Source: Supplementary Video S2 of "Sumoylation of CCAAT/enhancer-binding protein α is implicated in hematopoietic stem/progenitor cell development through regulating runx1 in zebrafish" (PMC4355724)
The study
The authors use antisense morpholinos (MO) to lower the small protein modifier SUMO, or its conjugating enzyme Ubc9, in zebrafish embryos, and examine definitive haematopoietic stem/progenitor cells (HSPCs), which are known to arise from the endothelium of the aorta.

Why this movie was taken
It is one of a pair of live recordings, control and SUMO-deficient, made to follow HSPC generation. The label MO marks this as the morpholino-injected embryo, probably the SUMO1/2/3 combination, though the paper says only SUMO-deficient. The line is Tg(flk1-EGFP); green marks endothelial cells. Single panel, with DA (dorsal aorta) and AV (axial vein) labelled at the start. Numbers appear in some frames; the paper does not explain them. Confocal z stacks were taken every 2 min, with imaging stated as 30 to 50 hours post fertilization; the exact span of this file is not given, and no clock or scale bar is visible in the frames seen.

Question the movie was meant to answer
Do cells bud from the vessel wall in this embryo, and if so where and how often?

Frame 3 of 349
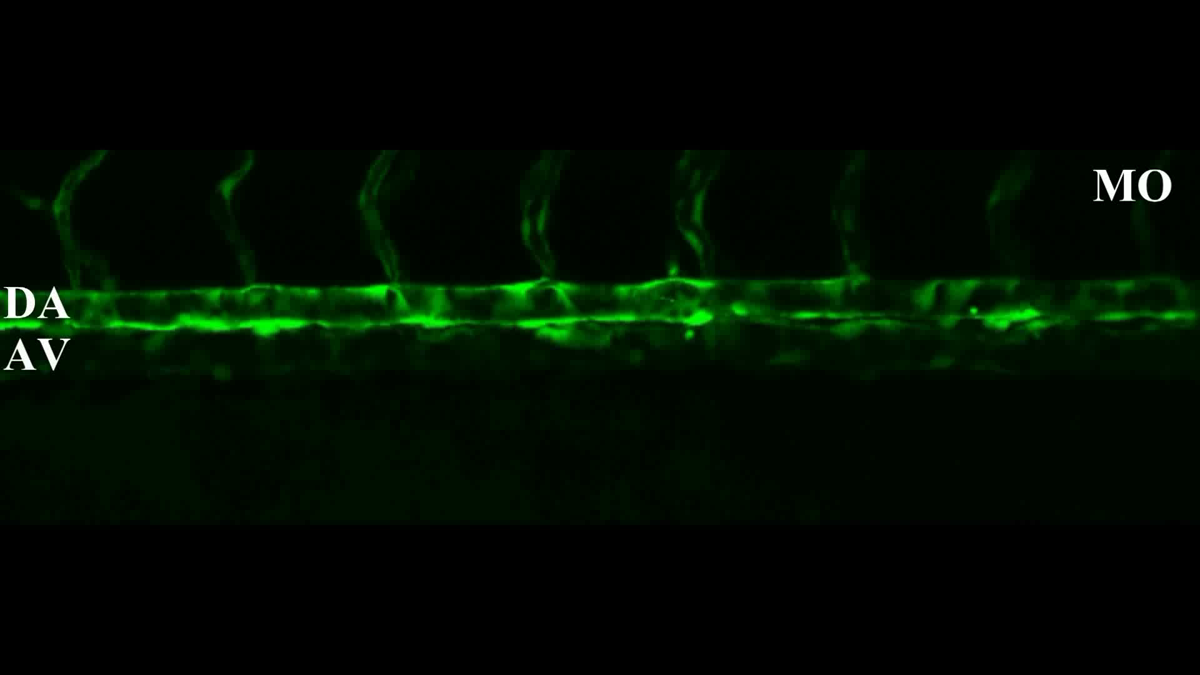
The trunk's main vessels form a flk1-EGFP-labelled tube system: the dorsal aorta carries blood tailward, the axial vein beneath returns it, and intersegmental vessels climb from the aortic roof between the somites. The aorta also makes blood. In normal zebrafish at about this age, some endothelial cells of its floor become haemogenic under regulators such as Runx1, bend outward into the space between the vessels, round up and detach. Most of these new HSPCs then enter the vein and later seed the caudal haematopoietic tissue. This embryo has reduced SUMO, so the test is whether floor cells can still start this transition, finish it and survive.

At the outset the vascular framework is in place despite the knockdown: aortic roof and floor bound a continuous lumen, and intersegmental vessels rise at regular intervals, so gross artery formation did not fail. The floor carries the strongest EGFP, and in the close-up one thick part of it bulges toward the vein. That could be a haemogenic cell beginning to bend, but also a thick endothelial cell body or vein roof overlapping in the z stack. EGFP reports endothelial origin, not blood commitment or sumoylation, and a single frame shows no cell leaving.

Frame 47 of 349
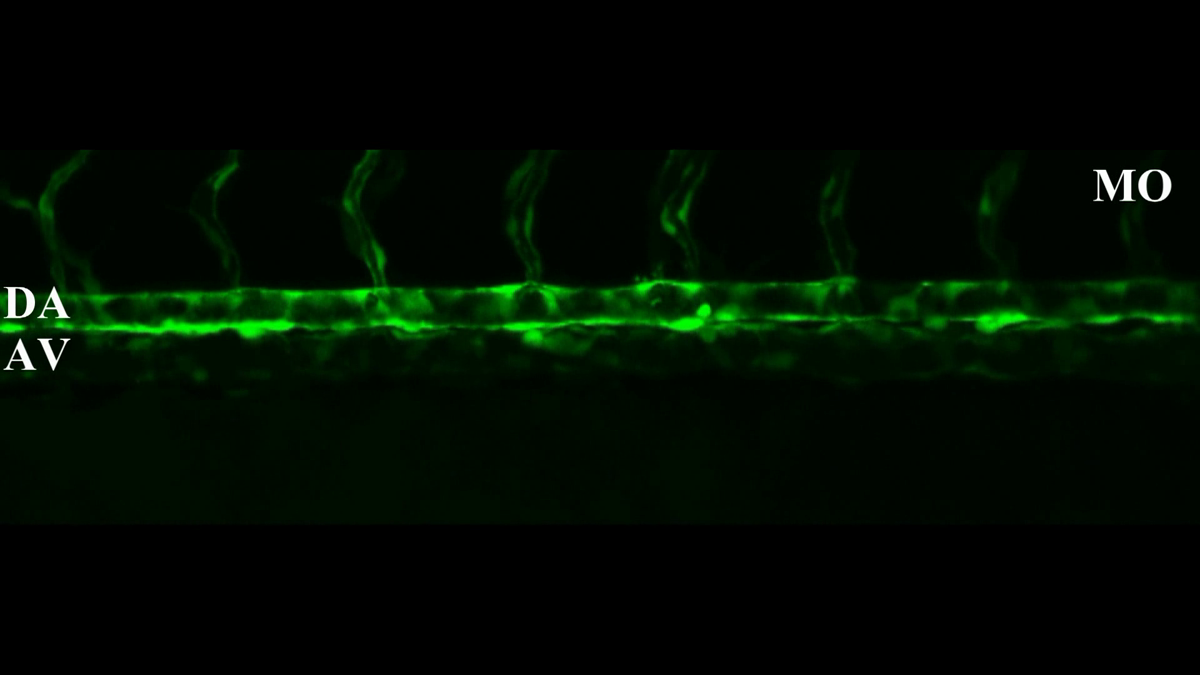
Floor endothelial cells are changing shape, but none can be followed leaving the aorta over these 44 frames. About a third of the frames repeat the one before, so only 29 new images pass, about an hour if each is one two-minute stack. Below the fourth intersegmental vessel, the bright end of a long cell under the floor gathers into a compact, rounded body with a paler part trailing behind it. It stays against the floor, so it is either a haemogenic cell bending slowly or a vein-roof cell. One segment closer to the labelled end, a thick, ragged stretch of floor smooths and sags slightly toward the vein, suggesting cortical remodelling.

The clearest change is beside the fifth vessel. By about frame 30 an EGFP-bright strip lies on the luminal face of a thick floor cell; it becomes two-lobed by 38 and, between 45 and 47, snaps into a sphere standing in the lumen next to a dimmer luminal cell. In normal zebrafish, haemogenic cells leave toward the vein side and not into the lumen (PMC11136496), so this could be misdirected rounding, a distressed cell, or a blood cell lodged on the wall. The roof and floor stay continuous, so the knockdown has not broken the artery.

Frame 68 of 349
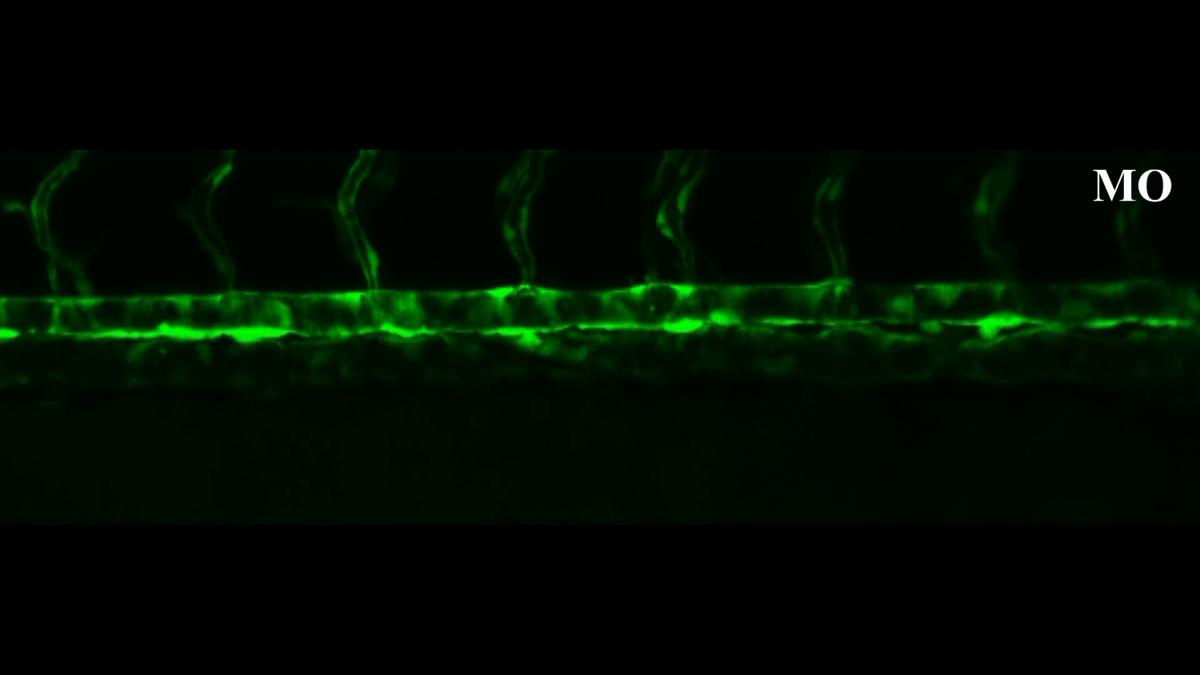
The aorta abruptly loses the rounded cell that stood in its lumen beside the fifth intersegmental vessel. The sphere creeps along the floor toward the sixth vessel by more than its own diameter, is still bright at frame 57 and is absent in the next new image, frame 59, about two minutes later if each new image is one stack. The dimmer luminal cell that had stood beside it from the outset is now exposed, and it spreads into a low, elongated swelling on the floor. No fragments remain. The sphere was probably swept off by the blood or burst between stacks, although it could have slipped out of the imaged depth. In embryos without blood flow, some cells emerge into the lumen and some released cells burst (PMC6105311), but nothing here reports flow, and a lodged blood cell letting go would look the same. It is a loss from the wall, not the normal exit toward the vein.

By the seventh vessel, a thick floor cell changes from oval to angular, with a corner pointing toward the vein, the normal direction of haemogenic bending, but it remains anchored. Below the fourth vessel, the rounded body becomes angular and less compact while its pale trailing part separates as a neighbouring cell, weakening the case for steady rounding there.

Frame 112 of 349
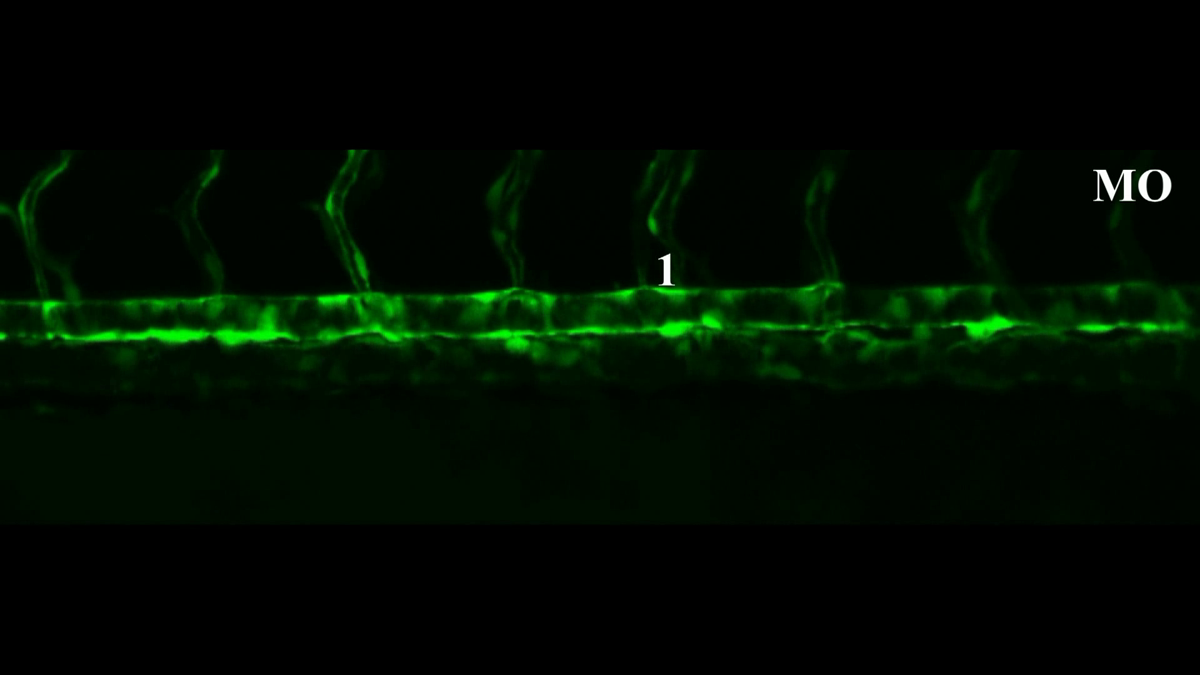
One floor cell beside the fifth intersegmental vessel is contracting its body while staying anchored, and no cell is seen leaving the aorta. The cell goes from a long, flat-bottomed swelling to a tilted spindle, then a shorter, thicker body, losing roughly a sixth of its length. Cortical actomyosin is probably pulling it together, as in early haemogenic bending elsewhere. Its smaller neighbour on the luminal side, left behind when the sphere vanished, also draws in and brightens into a tilted crescent from about frame 94. The authors' "1" appears above the larger cell at frame 105, so they may have marked it, but the number alone doesn't establish emergence.

Below the fourth vessel, the body I called less compact rounds up again, with a dark gap separating much of it from the floor, then broadens and dims. It is therefore probably a cell beneath the aorta or in the vein roof; if it came from the floor, its exit was not captured.

The seventh-vessel candidate flattens without detaching. Vertical bands newly visible in the aorta, and dim bodies in the vein, could reflect a small focus shift.

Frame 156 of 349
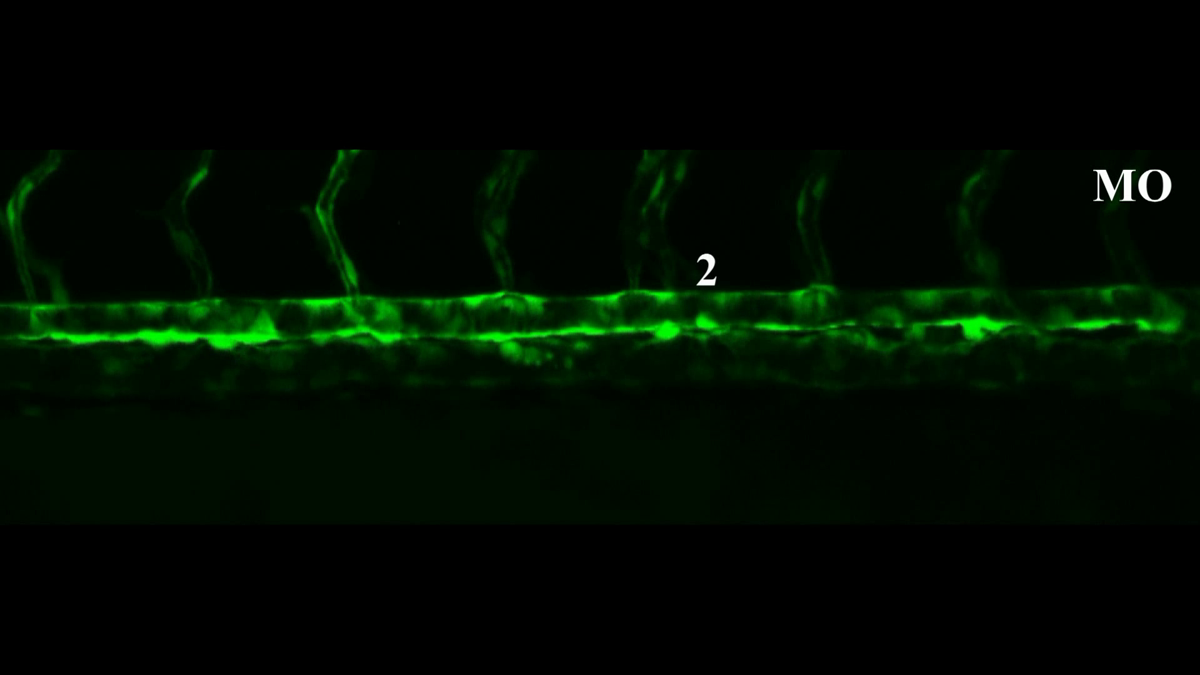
Two neighbouring floor cells near the fifth intersegmental vessel are rounding up, but neither leaves the aorta in these 44 frames, about an hour of new images. The first shortens and thickens from a spindle to a compact, nearly round body, still held in the floor by thin tapered edges. Its neighbour becomes a small round body on the luminal side. The authors' "1" sits over the first until about frame 147 and "2" appears over the neighbour at 152, so they are probably counting candidate emerging cells. Continued cortical contraction fits early haemogenic transition, implying that low SUMO need not block its start; release remains unproven. In normal embryos the step from flat to cup-shaped cell averaged 6.5 hours (PMC6105311), so slow progress is not itself a defect.

Below the fourth vessel, the pale cell beside the persistent bright body breaks into small EGFP-positive spheres between frames 125 and 130, within a few stacks. By 156 several spheres have gathered against the bright body's side. This suggests a dying cell's fragments, some perhaps taken up by a phagocyte, though vesicles in a vein-roof cell are possible. Because no cell was followed there from the floor, it isn't evidence of failed HSPC emergence.

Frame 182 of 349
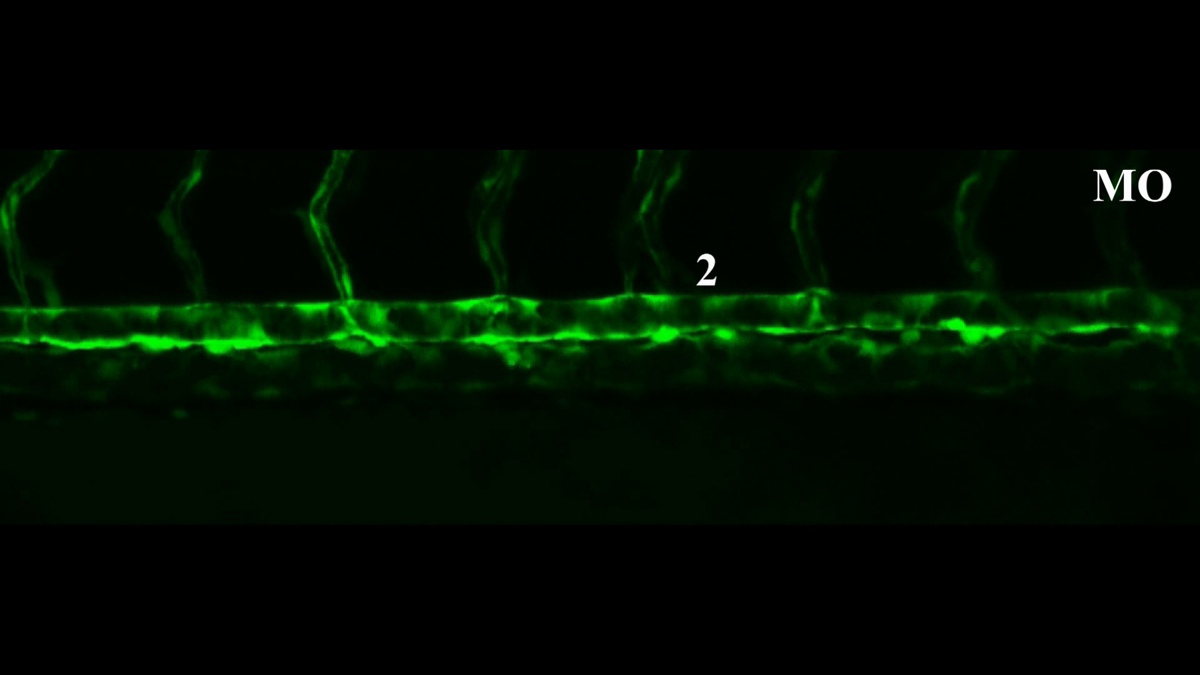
The small neighbour cell beside the fifth intersegmental vessel squeezes through the aortic floor. A bead appears on the floor's underside by frame 158 while most of the cell is still in the lumen; by 162, less than ten minutes later if each new image is one stack, most of it is a round body below and only a remnant stays above. It then slides away from the first cell, toward the sixth vessel. This hourglass passage is in the normal direction of HSPC exit and resembles the type of zebrafish emergence likened to migration through the endothelium (PMC11136496), though a luminal blood cell crossing outward would look similar. The cell still touches the floor, so complete release isn't shown. The first cell stays compact and anchored.

By the seventh vessel, a floor cell's thin extension on the luminal side thickens from about frame 164 and gathers into a rounded, EGFP-bright lobe by 173, beside the anchored body. It may be a second cell beginning to round up, or a protrusion of the first. The sphere cluster below the fourth vessel becomes smaller and more compact, which fits clearance of debris without proving it.

The EGFP-positive strand crossing the aorta below the third vessel has been present since the start and now shines more strongly, so it is an existing cell border or vessel link and not a new connection.

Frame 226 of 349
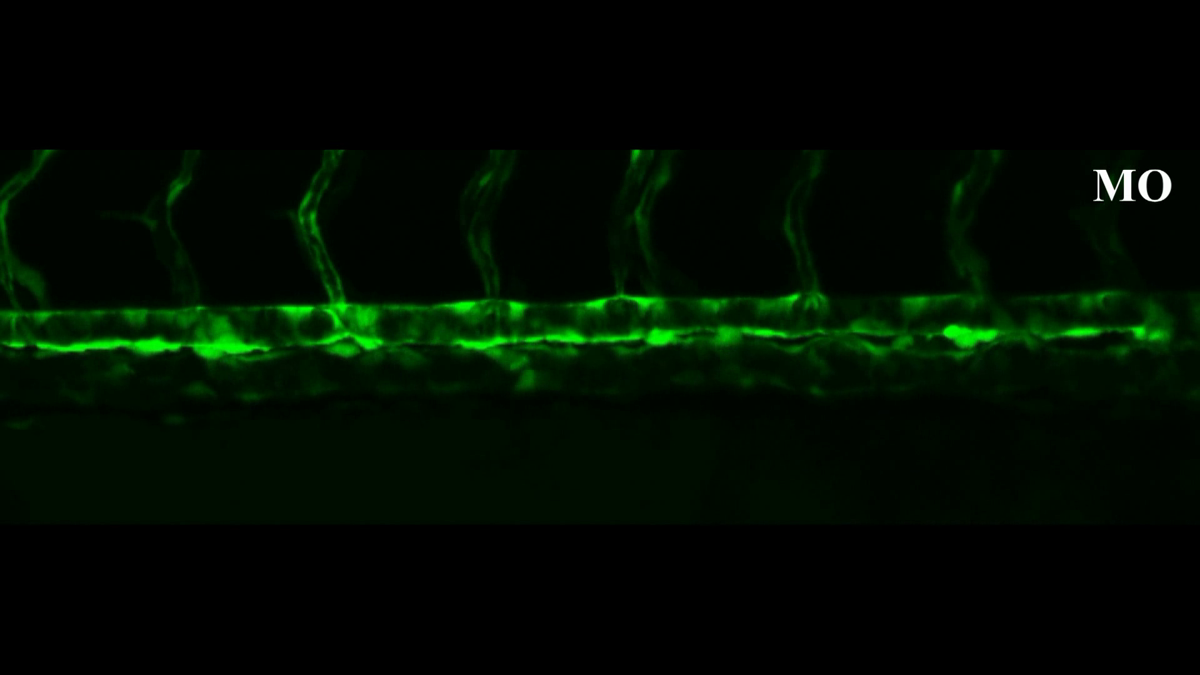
The cell that crossed the floor beside the fifth intersegmental vessel probably has not left. It stays a small, EGFP-bright body under the floor until frame 222; over the next few stacks it shifts toward the sixth vessel by about its own diameter and gives way to a broader, dimmer body at floor level by 226. The total EGFP in that stretch does not fall, so the same cell spreading or moving in depth is likelier than release, although a second cell coming into view as the first left remains possible. The authors remove "2" just before this. Its larger neighbour remains in the floor.

By the seventh vessel, the luminal lobe does not retract but becomes steadily shorter and rounder above the anchored body, so a second rounding cell is now the better reading.

Below the fourth vessel, the bright body that had lain against the floor moves off between about frames 178 and 200. It joins the clustered particles in one compact mass, travels toward the vein, elongates, and by 226 is in two parts, one deep in the vein. That behaviour suits a motile cell carrying debris. Macrophages do engulf some newborn stem cells in zebrafish (PMC9524573), but no macrophage marker is present here.

An EGFP-bright endothelial cell body slides down the third vessel's wall to the aortic roof.

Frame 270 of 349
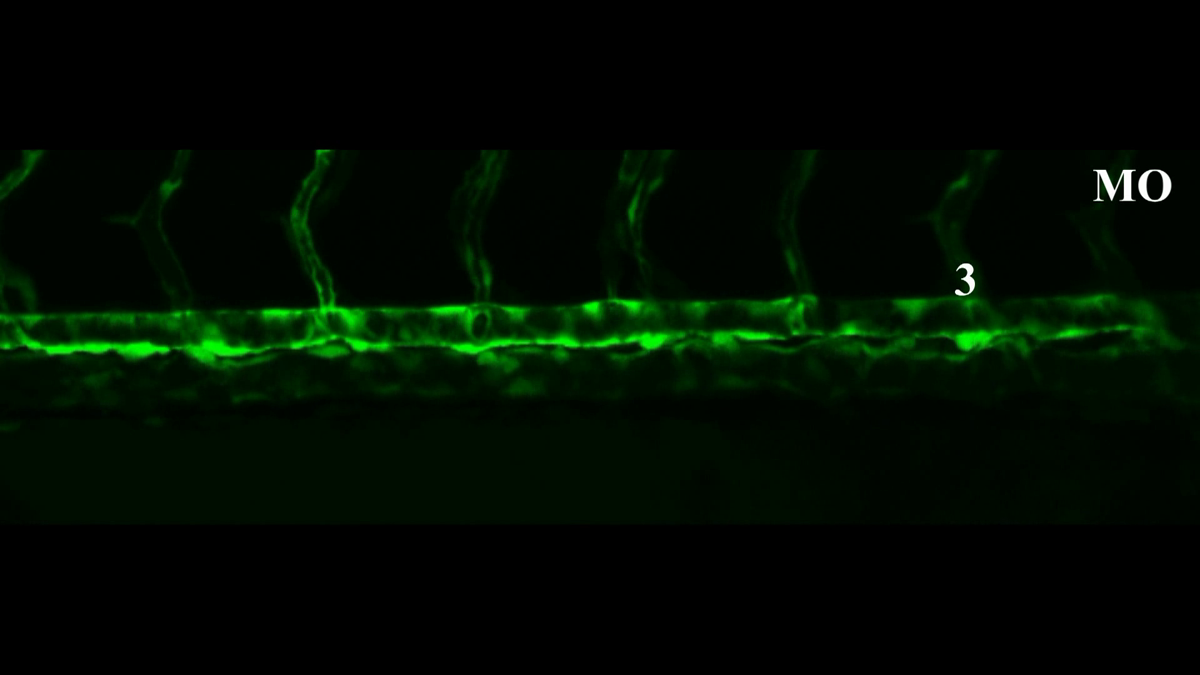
The floor by the seventh intersegmental vessel loses a rounded cell from its luminal face. The lobe there has become a complete EGFP-bright sphere by frame 241, standing above a wider anchored body; it is full at 242, faint at 243 and absent at 244, a few minutes at most. No fragments remain. It was probably swept into the aorta or burst between stacks, though it could have slipped out of depth; it was not seen passing toward the vein. The authors' "3" appears at 249 above the body that stays, so it may count this loss or mark the remaining cell. This is the second rounded luminal cell to vanish abruptly, after the one beside the fifth vessel.

Near the second vessel, a bulge under the floor separates from the bright cell above it: by 240–250 it hangs toward the vein as a wedge, then flattens along the floor's underside by 270. This is bending in the normal direction, still attached.

Beside the fifth vessel the larger cell stays anchored, and the dimmer body beyond it persists in the floor. The strand below the third vessel gains a second wall, and a ring opens below the fourth by about 264. These could be venous sprouts joining intersegmental vessels, known at this age, or endothelial borders around the vessel mouths coming into focus.

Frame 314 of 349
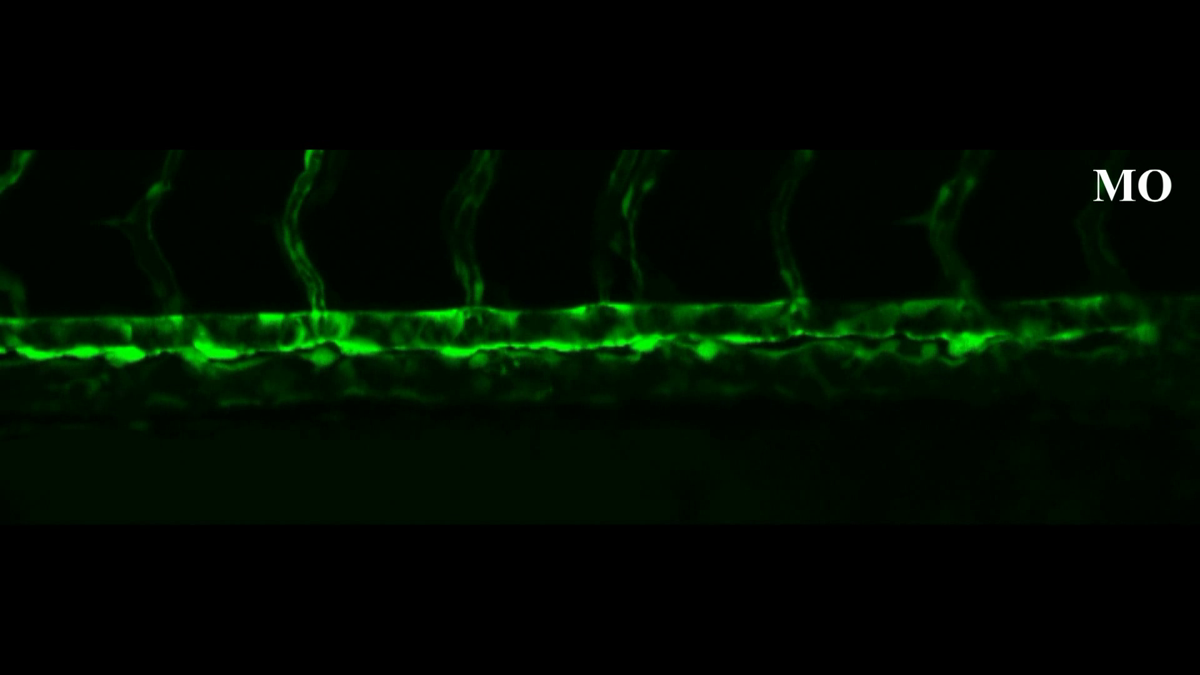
A floor cell between the fifth and sixth intersegmental vessels moves out beneath the aorta. The dimmer body that had lain in the floor since about frame 226 elongates downward from 287 and, by about 298, sits as a round body under the floor, displaced toward the vein by more than half its diameter; it stays there, touching the wall. It may be the same cell that crossed earlier, so this is a good candidate for a late step of HSPC exit, with release still unseen. The larger cell nearby lengthens along the floor again, so its earlier contraction was not a one-way step to exit.

An endothelial cell in the aortic side wall, beside the third vessel, is probably shifting its body from roof to floor. Its EGFP-bright mass spans the aorta's height by frame 292, narrows to a slanted strap by 307, and by 314 the link has thinned while a thick body lies on the floor. This would redistribute cells around the artery; it isn't budding, and an overlapping second cell remains possible. Beneath that floor, an oval cell becomes compact and round, its origin unknown.

Below the fourth vessel, the remaining pale material breaks into small EGFP-positive particles by about 300, again suggesting cell fragmentation or a debris-laden phagocyte. The seventh-vessel body stays anchored, becoming ragged, and "3" is gone by 311.

